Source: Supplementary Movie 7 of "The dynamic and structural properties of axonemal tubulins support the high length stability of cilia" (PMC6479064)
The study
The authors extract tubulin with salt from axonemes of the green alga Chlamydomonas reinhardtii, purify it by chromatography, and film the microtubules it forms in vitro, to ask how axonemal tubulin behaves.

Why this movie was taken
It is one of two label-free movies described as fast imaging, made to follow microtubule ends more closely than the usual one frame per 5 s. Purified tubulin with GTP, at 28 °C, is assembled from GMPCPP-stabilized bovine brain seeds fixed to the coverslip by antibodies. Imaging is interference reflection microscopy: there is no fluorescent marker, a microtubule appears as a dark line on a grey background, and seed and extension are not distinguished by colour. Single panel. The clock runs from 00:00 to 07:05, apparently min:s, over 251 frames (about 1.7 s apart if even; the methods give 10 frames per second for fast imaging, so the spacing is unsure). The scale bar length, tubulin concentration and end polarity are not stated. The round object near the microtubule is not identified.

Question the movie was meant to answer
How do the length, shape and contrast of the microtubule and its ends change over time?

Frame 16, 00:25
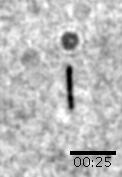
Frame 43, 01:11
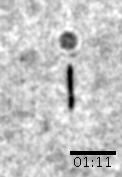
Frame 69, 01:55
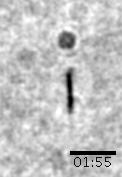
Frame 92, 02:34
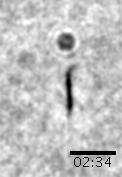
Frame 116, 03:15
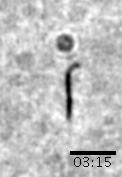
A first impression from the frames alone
Contour length is nearly conserved through the supposed catastrophe. Seen: between about 01:36 and 02:12 the dark shaft retreats by about a fifth of the scale bar. Shaft plus pale hook, read along the curve on the contact sheets, falls by only about 0.05 bar and is back near its starting value by 02:24. Inference: either most protofilaments disassembled while a minority stayed almost full length, or little tubulin was lost and the end bent and lifted from the glass. The second reading would mean no true catastrophe or rescue. The notes mention bending as a contributor but rest the rapid shortening on the dark shaft alone. Contour length is the more critical quantity, and my readings are good only to a few hundredths of a bar.

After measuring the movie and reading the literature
Microtubule end shortens partly, leaving a thin hook
In this one event the very end of an algal microtubule disappeared and the region behind it then dimmed while a paler hook stayed in place, which fits the authors' view that only part of the wall was lost; the full recovery of total length came largely from the opposite end growing.

No test available here can fully separate lost tubulin from tubulin lifted off the glass: this filament has no fluorescence record. What follows is one event.

A microtubule is a tube of about 13 protofilaments. The first reader saw that as the dark shaft retreated and a pale hook appeared, shaft plus hook hardly lost length, and asked whether most protofilaments had gone while a few stayed, or whether the end merely bent and lifted.

I traced the centreline. The dark shaft fell by 0.25 of the scale bar. The contour of that end fell by 0.09 bar, a third as much, and only about half of that was back by 02:24. The reader's smaller dip and full recovery appear only when the filament is measured tip to tip, because the opposite end grew meanwhile. So the recovery is largely one end offsetting the other, but the upper contour did hold still while the shaft dimmed.

From frame 62 to 67 the end receded with its edge still sharp and no hook. From 67 to 75 the tip stood still while the dark front ran back half a micrometre. Summed contrast fell by 20-37% depending on the method.

Loss before any bend, a flat shelf of contrast in the hook and a 0.7 um radius, too tight for an intact tube, favour a surviving subset of protofilaments. That is inference. The shaft is clipped at black, the hook darkens towards its tip later, its late flicker exceeds the other end's, and a light patch beyond the tip is no smaller than ordinary halos. A wall that split and partly lifted out of view is not excluded.

The other fast movie, Movie 8, agrees on a dim remnant but not on the rest. Mid-contrast length fell from 38.6 to about 22 px and total contour from 40.8 to 25.3 px, settling near 29; the middle dimmed a frame before the tip went. So near-conserved contour and the tip-first order are each found in 1 of 2 traced axonemal events. Movie 6 shows a dim remnant by eye. In 2 of 2 cleanly traced bovine events both lengths fell together (55.3 to 35.4 and 53.3 to 34.4 px; 28.1 to 17.1 and 27.2 to 16.0 px), with no remnant.

The source paper already says only some protofilaments underwent catastrophe, shows this filament in Fig. 4h and draws it in Fig. 5; a reviewer raised bending. The nearest outside paper opened, PMC6035287, describes curled incomplete ends under EB3 and CLASP2. The retreat speed, about 2 um/min, is within the paper's range. What remains new is a measurement on one filament.

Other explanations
1. Little tubulin lost; intact end bent and lifted (about 7%). For: IRM dims with height, and ends in Movie 1 go white, apparently lifted. Against: sharp end lost before any bend; flat hook contrast; bending cost; early hook flicker not above the dim straight lower tip (6.5 against 8.5 in frames 79-91, 7.5 against 9.0 in frames 105-125). The light patch is about equal to the largest ordinary halos (+20 to +38), so it neither shows nor excludes contrast inversion.
2. The wall splits along a seam after a short true loss, and the missing strand lifts out of view (about 15%). For: keeps contour, allows bending. Against: contrast falls; but IRM alone cannot exclude it.
3. Drift, sliding or the round body pushing the end (about 1%). Lower dark edge steady. The round body shifts with the background, not with the shaft, so it is probably dirt in the optical path (inference).
4. The return of length to its starting value by 02:24 is opposite-end growth: shown. It does not explain the stationary upper tip in frames 67-77.

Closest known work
PMC6479064 (source, opened): same event, same partial-catastrophe reading. Left as new: only the contour measurement and the order of loss in one filament.
PMC6035287 (Aher et al. 2018; passages opened), nearest outside paper: dimmer, often bent or curled region between leading and lagging EB3 comets, explained by lagging protofilaments that catch up ('tip repair'). Differs: EB3 and CLASP2 present, fluorescence, protofilaments lag in growth rather than being lost in shrinkage.
PMC8713758 and PMC7041679 (search openings only): lattice defects and catastrophe; CLASP2 at curved tips.

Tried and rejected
Slow speed as a novelty: rejected, because ~2 um/min lies inside the paper's own range (Fig. 2h) and the clock is uncertain. Two-step order as a general rule: rejected by Movie 8. Contrast inversion beyond the tip: undecided. Hook flicker as a height test: no excess early, excess in frames 150-170, weak because background noise is similar. Counting protofilaments: rejected, shaft clipped. Movie 8 at 0.68 cut-off was unstable before the event because that end was already tapered, so 0.42 was used; its late contour rise may include a separate dim object. Bovine 0.68 cut-off too noisy. One bovine filament, beside the clock text, lost track and was excluded. Movie 6 was judged by eye only. Five literature searches gave no paper plotting contour against dark length.

